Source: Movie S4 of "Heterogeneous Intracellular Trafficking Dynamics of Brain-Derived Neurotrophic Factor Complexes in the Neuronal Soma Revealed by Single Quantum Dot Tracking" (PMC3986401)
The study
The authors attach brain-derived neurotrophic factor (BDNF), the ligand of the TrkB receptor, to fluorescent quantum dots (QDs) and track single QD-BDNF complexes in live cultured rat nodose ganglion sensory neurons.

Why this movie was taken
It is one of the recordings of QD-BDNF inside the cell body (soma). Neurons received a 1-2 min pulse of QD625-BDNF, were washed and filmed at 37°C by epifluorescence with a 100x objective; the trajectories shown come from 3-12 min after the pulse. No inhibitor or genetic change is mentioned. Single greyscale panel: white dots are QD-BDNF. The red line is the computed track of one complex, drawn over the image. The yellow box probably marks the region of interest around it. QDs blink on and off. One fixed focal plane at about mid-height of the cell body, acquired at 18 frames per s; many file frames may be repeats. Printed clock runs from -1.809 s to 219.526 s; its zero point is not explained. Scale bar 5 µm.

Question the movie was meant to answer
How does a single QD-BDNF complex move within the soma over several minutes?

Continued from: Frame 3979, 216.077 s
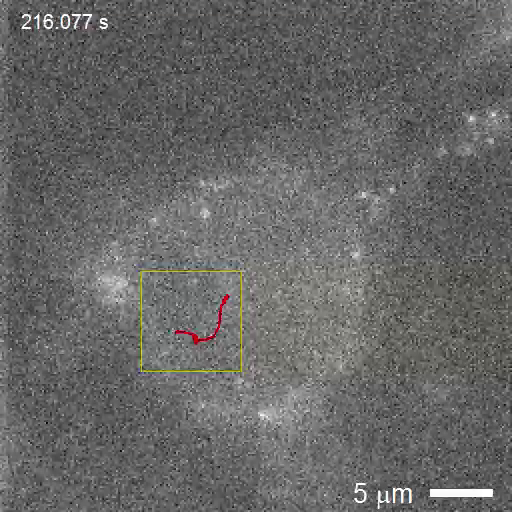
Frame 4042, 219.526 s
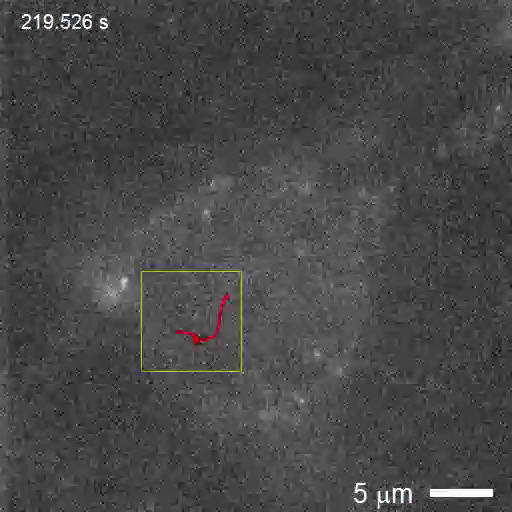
The neuron ends the recording with the tracked BDNF complex still parked. Its track gains nothing in 3.4 s, when the second run's speed would have added 1.0-1.7 µm, and the second hold now approaches 80 s. No sharp dot marks the tip, but diffuse light remains about half a micrometre beyond it, so the complex is probably still there, dim and out of focus.

Over some 220 s the track ends about 5 µm from its start after roughly 7 µm of path, nearly all of it gained in about 20 s: one fast run of about a second, then a slower run of some 18 s with a stall. Long holds broken by short runs fit an endosome intermittently engaged by motors better than free diffusion, though neither motor, tether nor compartment is identified.

Another complex deep in the soma stays within about 0.2 µm from 217.2 to 219.5 s, so it is also confined. Dots about 2 µm from it appear at slightly different positions and may be one jittering complex or two blinking ones. The neurite complexes fade together by 219.1 s, which suggests defocus or weaker contrast rather than transport.

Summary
A nodose neuron binds BDNF at its surface. In other neurons, TrkB and its ligand are then endocytosed and sorted or carried by motors along microtubules. Here most visible QD-BDNF stayed near the soma's rim, though the soma also held several inner complexes, and most kept their places while blinking. The soma itself crept by about 1 µm over the first 110 s and partly back after about 190 s.

The tracked complex ran about 1.5 µm into the peripheral cytoplasm between about 1.3 and 2.4 s, near 1.3 µm/s, then was held for nearly two minutes. Its only shift in that time, a few tenths of a micrometre, matches the creep of the soma. From about 118.5 s it moved deeper, stalled between about 123.6 and 126.3 s, turned and ran on at 0.3-0.5 µm/s. It slowed near 132.8 s and had stopped by about 138 s. Diffuse light stayed at the track's end until 219.5 s, so the second hold is real, although in the last 15 s the light lay about 0.5 µm beyond the drawn track. This fits an endosome that motors engage intermittently, but no motor, tether, compartment or TrkB was labelled.

Other ligand moved too. Two complexes in turn travelled inward from the same stretch of rim, dots shuttled along the base of a probable neurite, and that neurite swung sideways by about 4 µm.

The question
The complex moves by stop and go: one fast and one slower directed run separated by long holds, ending about 5 µm from its start after roughly 7 µm of path. The movie answers this partly. The runs are clearest at 1.6-2.4 s and from 118.5 to 135.5 s, with a dot at the leading end at 1.6, 123.6, 129.0 and 131.7 s. The knot from 26.2 to 115.1 s shows the first hold, and the unchanged track with light at its end at 172.4 s the second. Most other complexes moved at most about 0.2 µm during the second run, which argues against cell drift. In the study's companion recording of a membrane complex, a jagged track spread over about 3 µm in 11 s, quite unlike these smooth runs and tight holds. In other sensory-neuron cell bodies most QD-BDNF was stationary, and the few complexes that travelled ran at about 1.1 µm/s for about 2 s and paused for about 5 s [PMC9008462]. The first run here is typical of that, but the holds are far longer. One complex in one focal plane cannot show how common this is, or identify the mechanism.

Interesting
1. The neuron released this cargo after a long hold while most neighbours stayed still, and its path bent sharply. The second run was about a third as fast as the first. Motors may be switched on per endosome, with turns at curved or crossing microtubules. Confidence is moderate for directed transport and low for the cause. Test: label microtubules, and inhibit dynein or disrupt microtubules or actin while tracking many complexes.

2. One complex moved about 1.5 µm inward from the rim above the box between about 104 and 118 s and stopped. At about 154-160 s a second followed the same line to the same place. A shared cytoskeletal track leading to a common dock could explain this, as could a membrane fold. Confidence is high for the movement, moderate for the shared route and low for uptake. Test: co-image the plasma membrane, clathrin and Rab5, with an acid wash or surface quencher to tell surface from internal ligand.

3. At the neurite base a dot moved outward until about 112 s and came back by about 115 s; others ran inward at about 144-150 and 160-169 s, the last then parking near the soma. Opposing kinesin and dynein could produce this. Confidence is moderate for the movements, because the dots are dim and blink, and low for the motors. Test: apply ligand only to distal neurites in compartmented cultures, and inhibit dynein or kinesin.

